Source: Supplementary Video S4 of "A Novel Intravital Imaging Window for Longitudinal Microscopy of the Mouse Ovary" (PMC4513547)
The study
The authors build a titanium and coverslip window that holds the ovary of a living mouse for repeated microscopy. They use it to film normal ovarian tissue, and human ovarian carcinoma ES-2 cells placed in the ovarian bursa, or on the coverslip facing the ovary, of nude mice.

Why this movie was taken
It belongs to the tumor part of the study and follows ES-2 cells at collagen in the living, anaesthetised animal. One panel, two-photon microscopy. Cyan is the fluorescent protein made by the tumor cells (probably eGFP, as in the related figure; tdTomato was also used). Yellow is second harmonic signal from collagen, which needs no label. By the general methods, movies are deconvolved, bleach-corrected maximum intensity projections of z-stacks. The printed clock (h:mm:ss) runs from 0:00:00 to 3:53:20. Scale bar 50 µm. White arrows stay at fixed positions; their meaning is not given. The day after transplantation and the exact site are not stated.

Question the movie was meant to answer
Over a few hours, do the tumor cells change shape or position, and how does any change relate to the collagen fibers?

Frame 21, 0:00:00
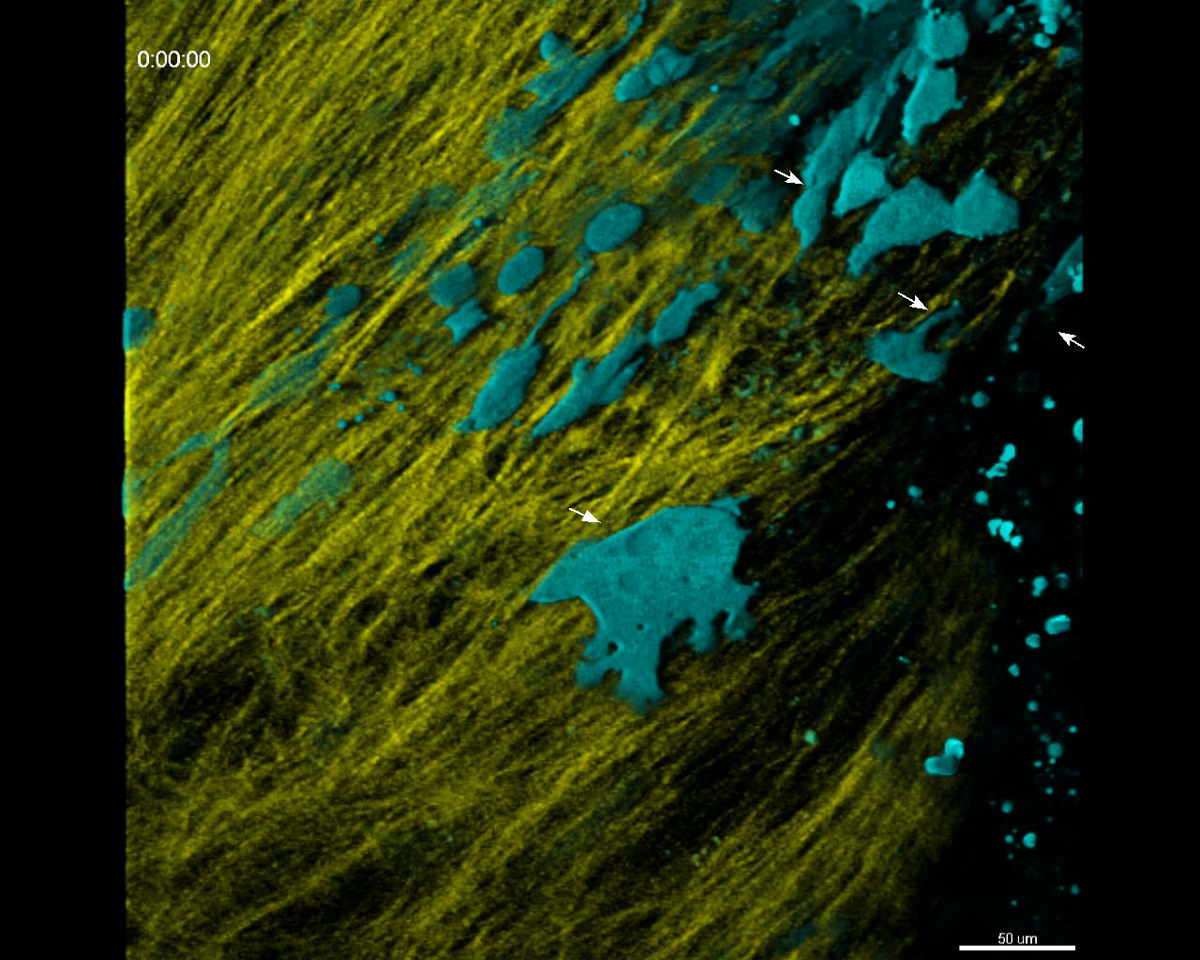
ES-2 cells, a human ovarian carcinoma line, are living in or against a bed of fibrillar collagen in an anaesthetised mouse. Ovarian carcinoma usually spreads by shedding cells that attach to tissue surfaces and invade the matrix beneath. In other systems, migrating cells grip collagen through integrins, extend actin-driven protrusions and contract their rear, and aligned fibers can steer them (contact guidance). The next four hours test whether these cells reshape or move, and whether the fibers set the direction.

At the start, the collagen forms a dense sheet of roughly parallel, wavy bundles that thins toward a collagen-poor margin. The tumor cells already differ in shape. Many within the fiber field are spindles lying along the bundles, some with a long thin process, which fits contact guidance; a few nearby are compact ovals about 20 µm across. Broader, polygonal cells cluster near the margin, where one cell extends a forked, curved process. One very large, flat body, about 100 µm across, has one smooth edge and one lobed, ragged edge; it may be a single spread cell or several joined, and the lobes could be protrusions or retraction remnants. Small bright spheres beyond the margin are probably cell fragments. Because this is a projection, overlap with collagen does not prove contact, and a single frame cannot show movement.

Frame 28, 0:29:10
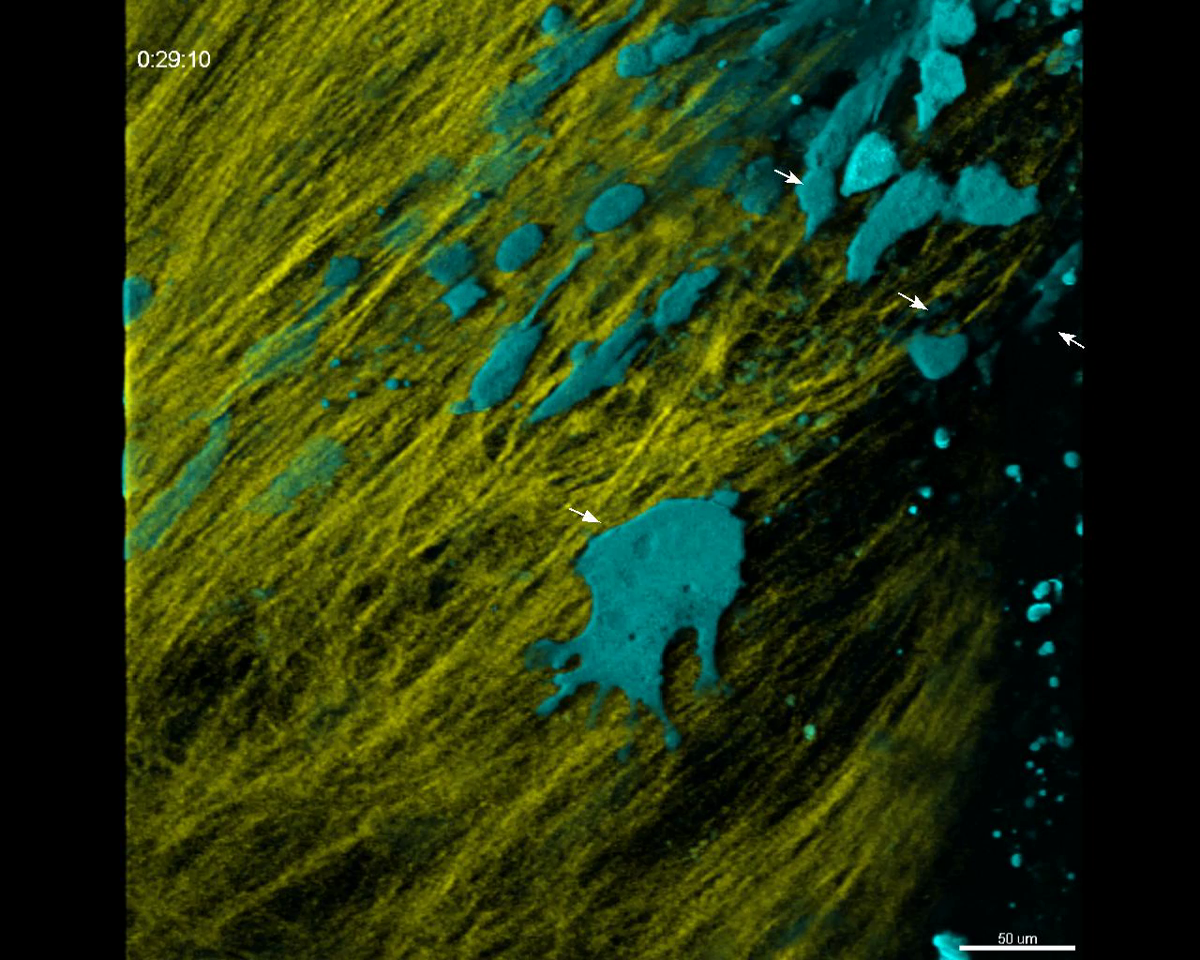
The tumor cells are remodelling their edges faster than they are travelling. The very large body withdraws its pointed corner within about 17 minutes while its ragged side pushes out long, knob-ended fingers, some 15–25 µm beyond the old outline. That advance favours active protrusion over the retraction remnants I offered earlier, at least for these fingers, probably with actin polymerisation extending them and actomyosin pulling in the lost corner. Some fingers point along the collagen bundles and others across them, so fiber direction alone does not set where it probes.

Near the margin, the forked cell loses its process and draws into a compact body about 25 µm across, its center shifting roughly 13 µm toward the collagen-poor side; release of adhesion and contraction would explain this. A polygonal neighbour extends its outer edge. The aligned spindles keep their form, and they and the ovals shift together, more consistent with tissue drift than migration. Beyond the margin, fragments change position from frame to frame, as if loose in fluid.

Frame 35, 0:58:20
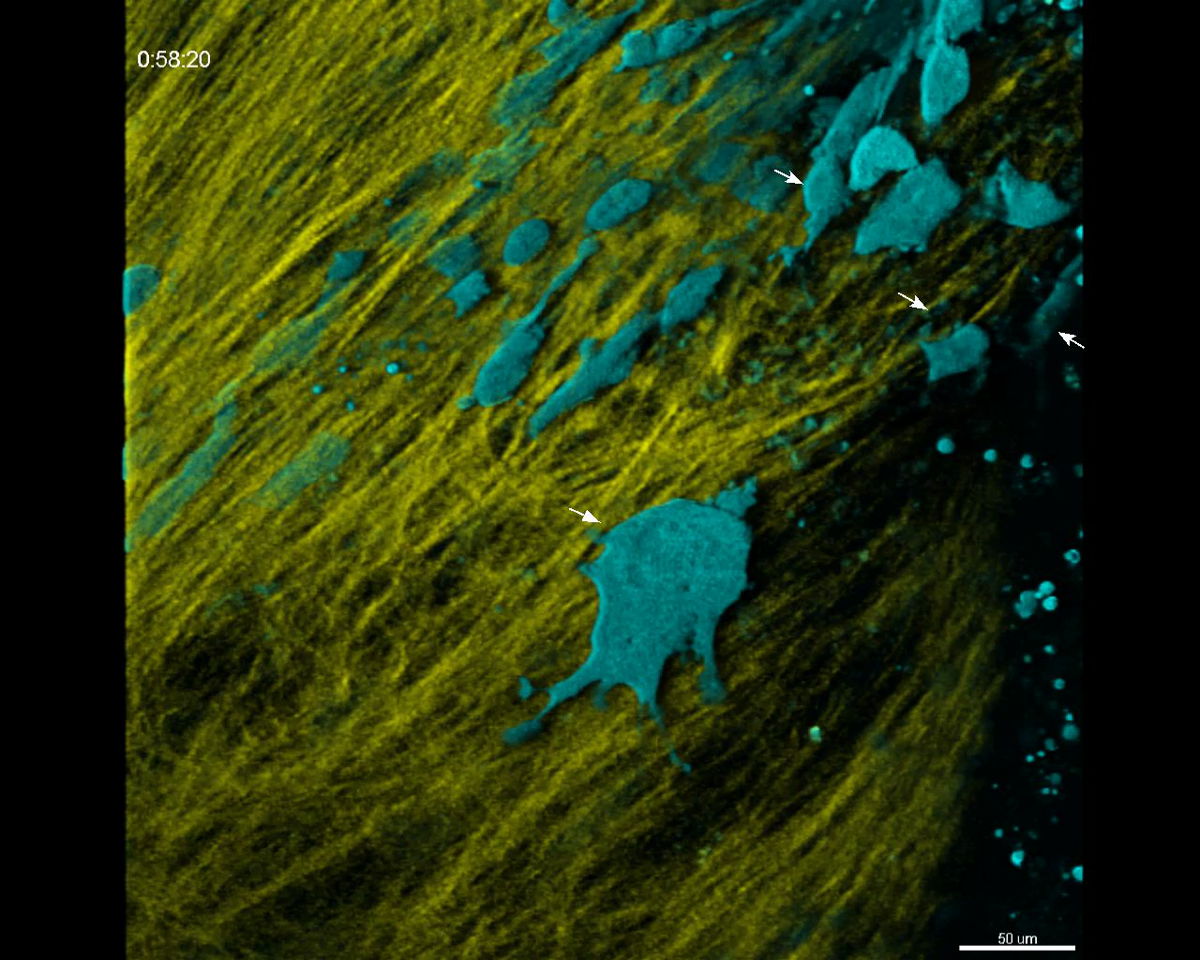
One oval cell in the fiber field is almost certainly dividing. Smooth-edged and about 28 µm long at 0:29, it pinches at its middle by 0:42–0:46 into two equal lobes, which then press back together inside one outline with a seam between them. This is what cytokinesis looks like, though chromosomes are unlabelled. The long axis lies within about 10° of the local collagen; in other tumor cells in collagen gels, the long axis of an elongated mitotic cell predicts its division axis (PMC4872764).

The large body is sorting its protrusions. Several short fingers give way to one thick process whose tip lies about 20 µm farther out, roughly along the bundles, while a cross-fiber finger thins to a beaded thread. Fiber grip could stabilise the aligned process, but another cross-fiber finger persists. The main body stays put.

At the margin, an elongated cell pulls in its tail, and its polygonal neighbour breaks contact and shifts about 15 µm outward, beyond the roughly 3 µm drift, suggesting adhesion release and migration. The compacted cell regains corners, and the arrowed cell above lengthens a thin tail. The aligned spindles mostly drift.

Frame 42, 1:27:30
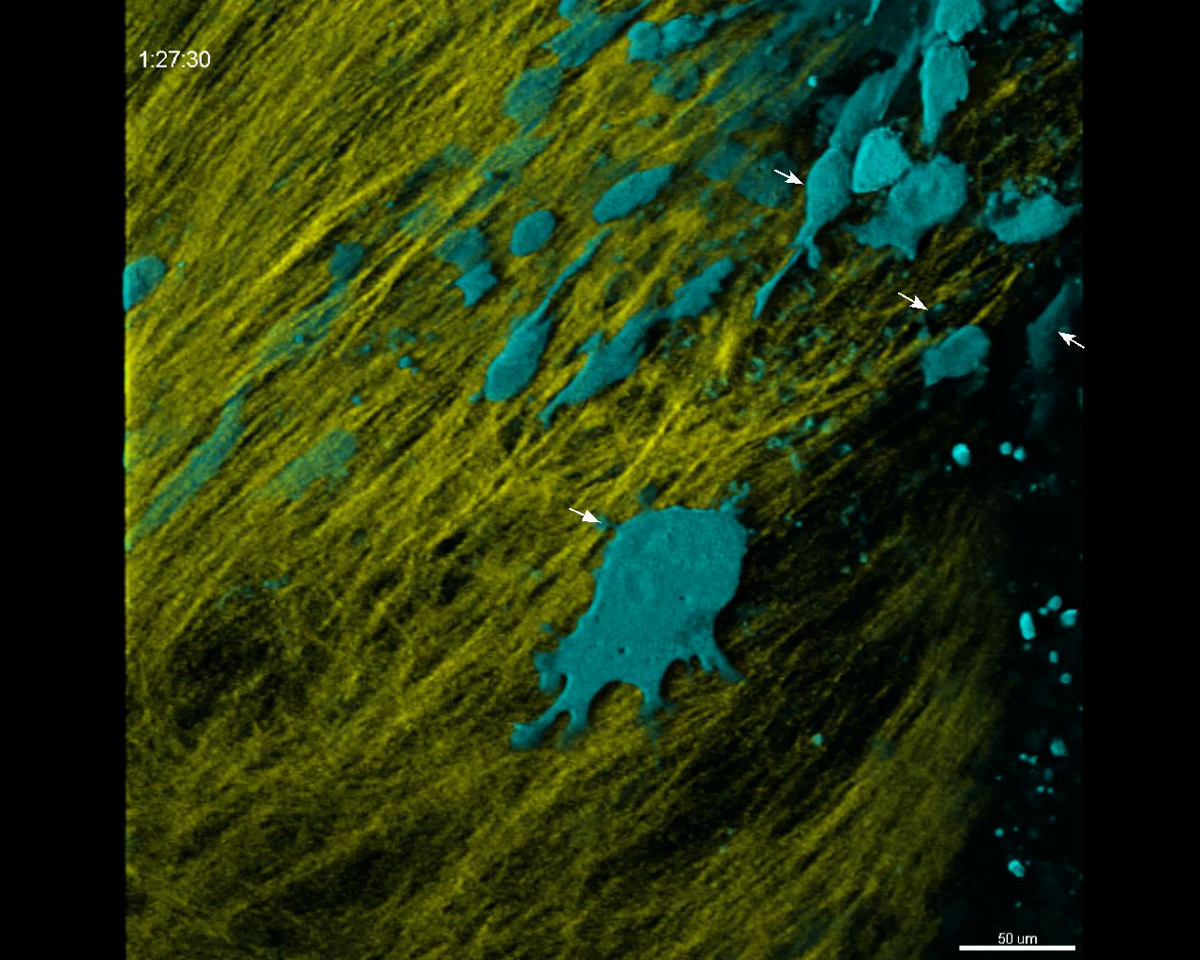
The arrowed cell near the margin is probing far ahead of a body that stays almost still. Its tail tip advances roughly 25–30 µm, nearly 1 µm per minute, roughly along the collagen, and ends as a thin straight process with a short spur at its base. This fits actin-driven extension stabilised by fiber grip, so contact guidance is plausible here, though overlap in projection cannot prove adhesion.

The large body reinforces the same side as before. Its concave flank beside the thick process fills into a broad, notched lobe and the beaded thread is withdrawn, while the opposite corner thins to frayed strands, possibly retraction fibers. Yet the process tip hardly advances, so this is redistribution rather than clear travel.

The pair of daughters from the pinched oval, still pressed together, lengthens from about 32 to 38 µm along the bundles and draws out a point at one end, so the far daughter is probably starting to spread on the fibers.

The compacted cell loses its upper corners again, so its reattachment looks unstable. The arrowed cell beyond the margin appears longer, by extension or by entering the imaged depth. The aligned spindles and the other ovals shift together by 3–5 µm, still favouring tissue sliding over migration.

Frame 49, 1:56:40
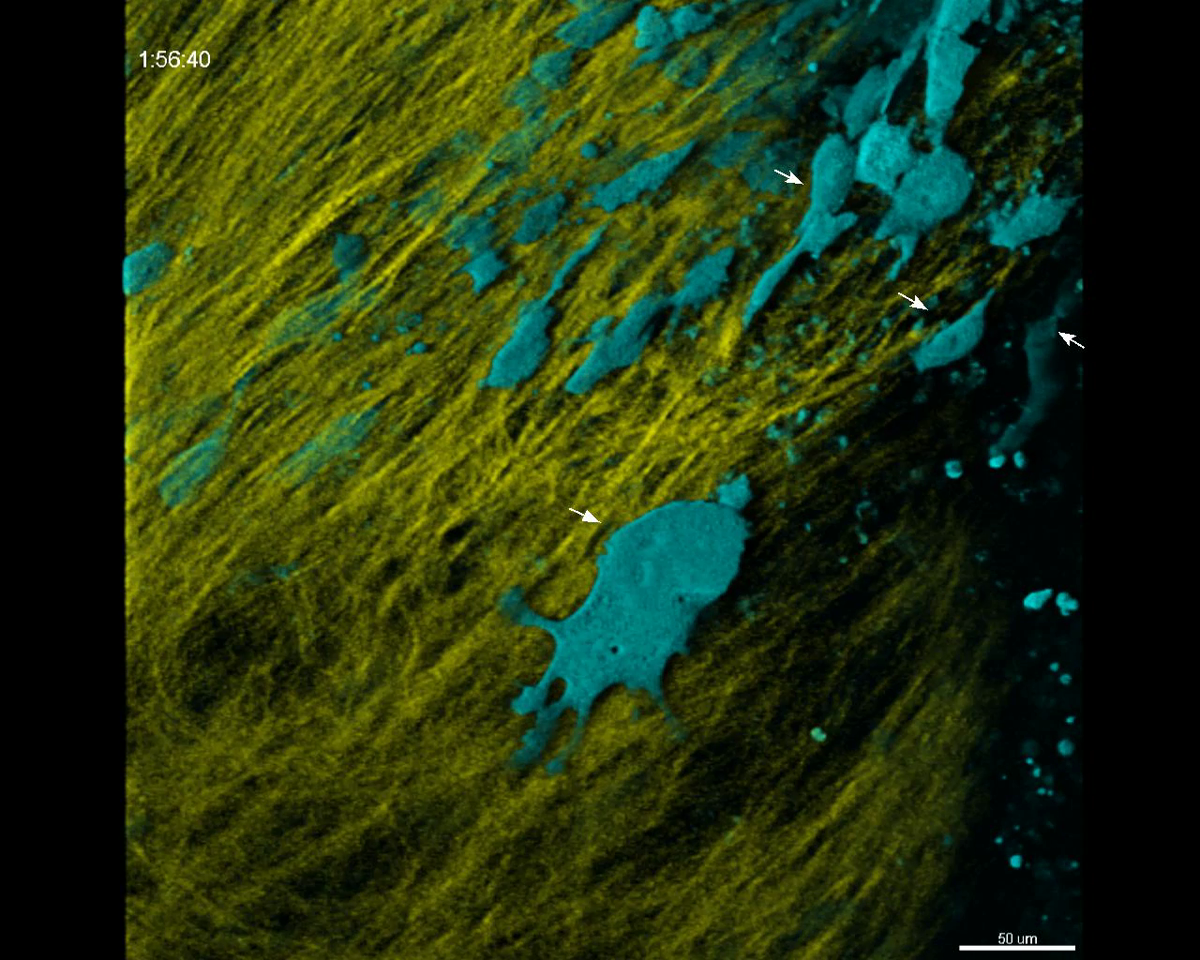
Adhesion to collagen now seems to be reshaping the compacted cell at the margin. From about 1:40 it changes from a polygon into a spindle, growing from roughly 35 to 48 µm and drawing out a point along a collagen strand. This is the clearest contact guidance so far, with probable fiber grip and actin-driven extension, so its earlier loss of corners was not a final detachment.

The arrowed cell above slows its tip to about 8 µm of advance while its process thickens and branches, as if cytoplasm were filling a tested path. Its polygonal neighbour pulls in one broad edge and puts out a narrow foot.

The large body withdraws its margin-side finger after 1:40, narrows, and splits its thick process into several fingers. A new arm crosses the bundles, so probing remains only partly guided.

Within the fiber field, the divided pair stretches from about 38 to 48 µm along the bundles and becomes ragged at its blunt end, as expected of daughters regaining adhesion. A second oval, smooth until 1:31, abruptly turns ragged and dims as small labelled bodies appear around it; this could be blebbing or shedding, though a depth shift may contribute. One spindle loses its tail.

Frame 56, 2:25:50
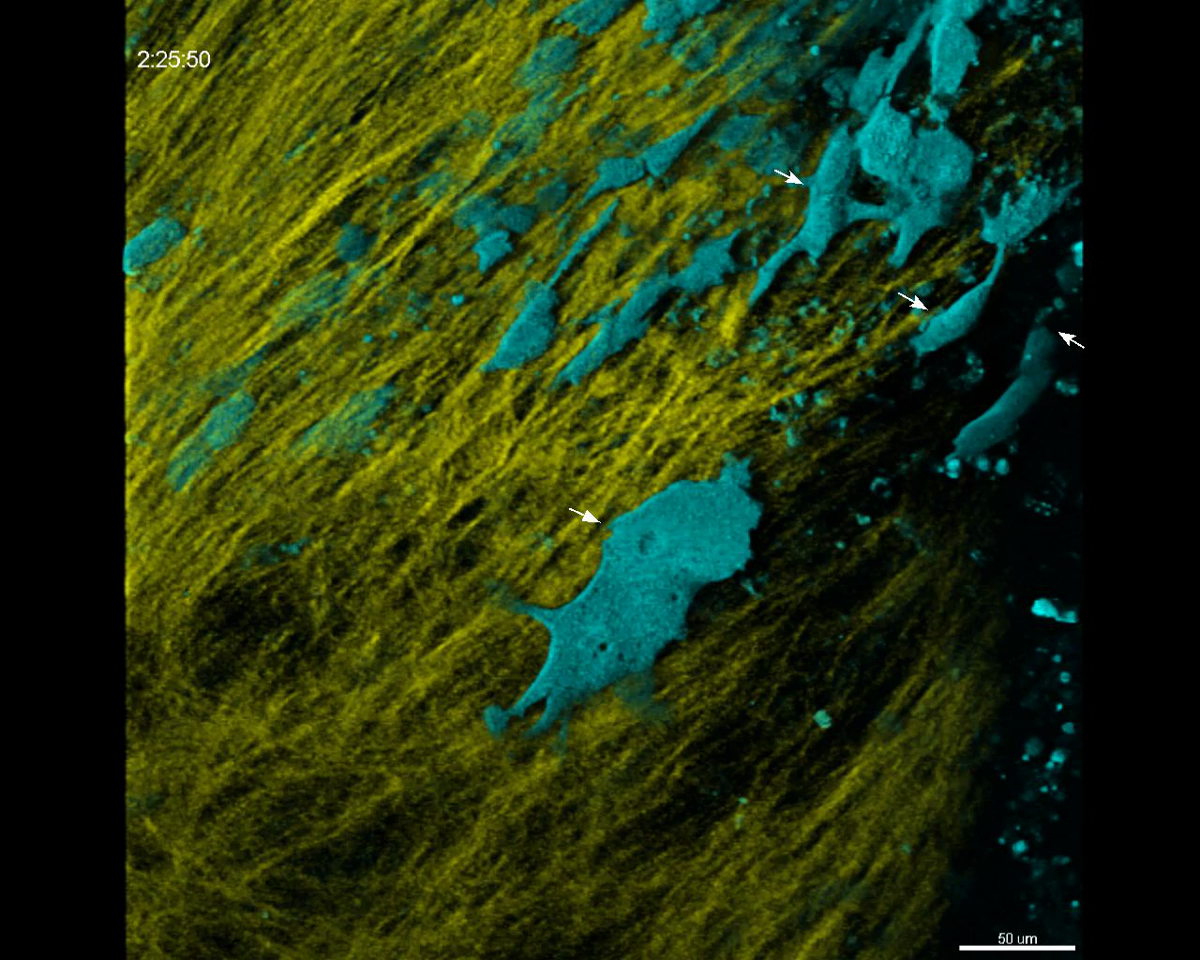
The two daughters in the fiber field come apart visibly. A cleft opens at mid-length by about 2:05 and narrows to a waist, and each daughter draws out a process away from the other along the collagen, the pair spanning about 60 µm by 2:25. This completes the division seen earlier, with fibers probably orienting the respreading.

The margin cells are reaching toward each other as well as along collagen. The upper arrowed cell extends its side spur across the local fibers to its polygonal neighbour from about 2:13, while its long process thins without advancing beyond tissue drift; my idea that cytoplasm was filling that path looks wrong. The former compacted cell draws its tail out by 10–13 µm to meet an extension from the cell above. These apparent bridges could be adhesions, but projection overlap is possible.

The arrowed cell beyond the margin shows the clearest migration here: its end nearer the collagen advances about 20 µm as its opposite end shortens, moving against the roughly 7 µm drift. Traction on an unlabelled surface is plausible, because no collagen signal lies beneath it.

The large body withdraws most of its long fingers, while its smooth margin-side edge turns angular, so its earlier polarity was temporary.

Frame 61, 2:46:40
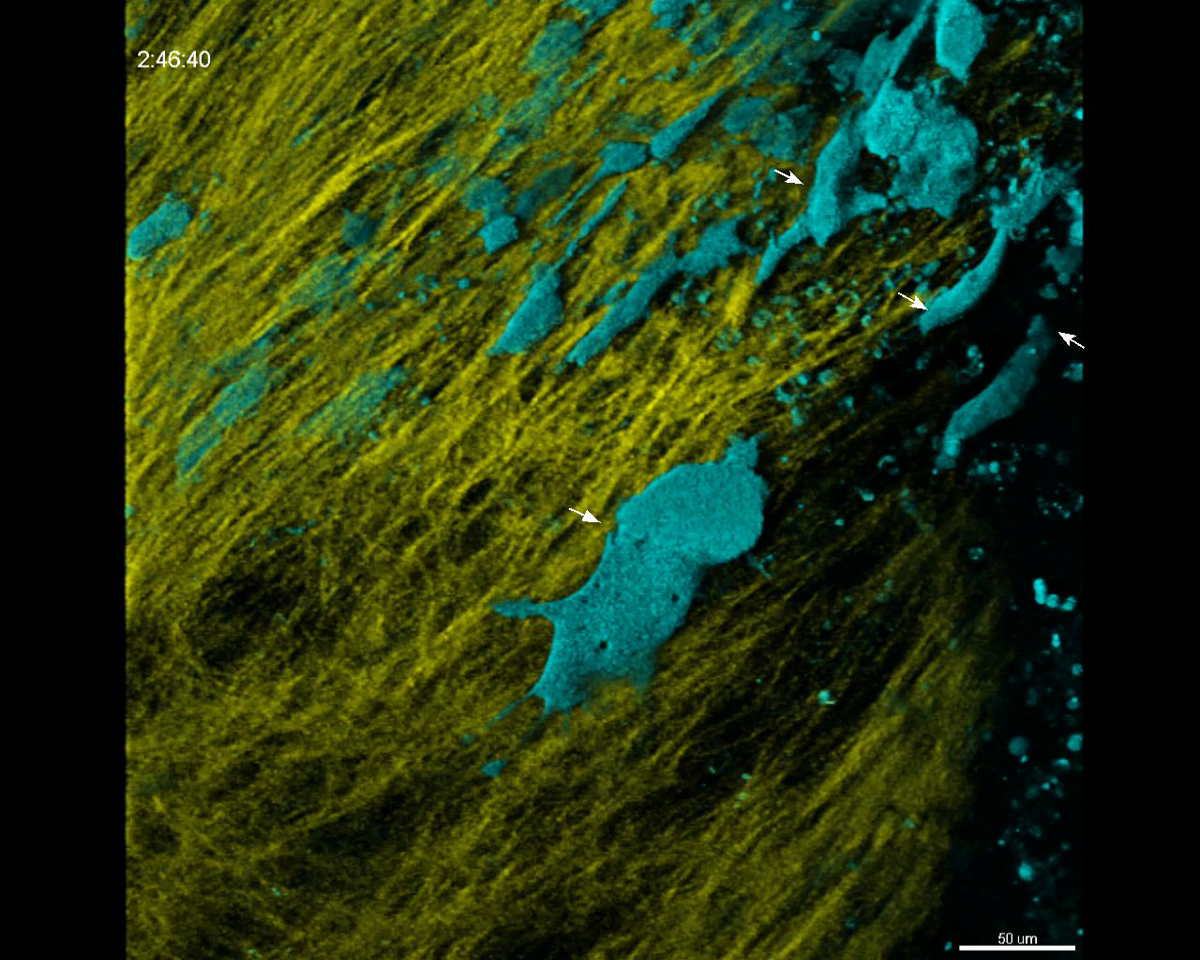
Contacts among the margin cells are proving unequally stable. The upper arrowed cell's bridge to its polygonal neighbour separates by about 2:42, leaving a blunt spur, while the neighbour withdraws its narrow foot and rounds its lower edge; the cell above that neighbour also pulls in its connecting tail. These contacts were probably brief and weak enough for contraction to break. By contrast, the former compacted cell keeps its apparent link to the cell above, and the link thickens, although overlap remains possible.

The large body first stretches its lower fingers along the collagen, then thins and withdraws them after 2:38, leaving a separate-looking piece beyond the edge. This probably reflects a firmly attached tip left behind, unless a connecting thread is unresolved. Meanwhile, a flank protrusion advances about 11 µm obliquely to the bundles.

The arrowed cell beyond the margin narrows and extends its collagen-side end against the 8–10 µm drift, but an adjoining fragment may exaggerate its reach. The aligned spindles mostly drift.

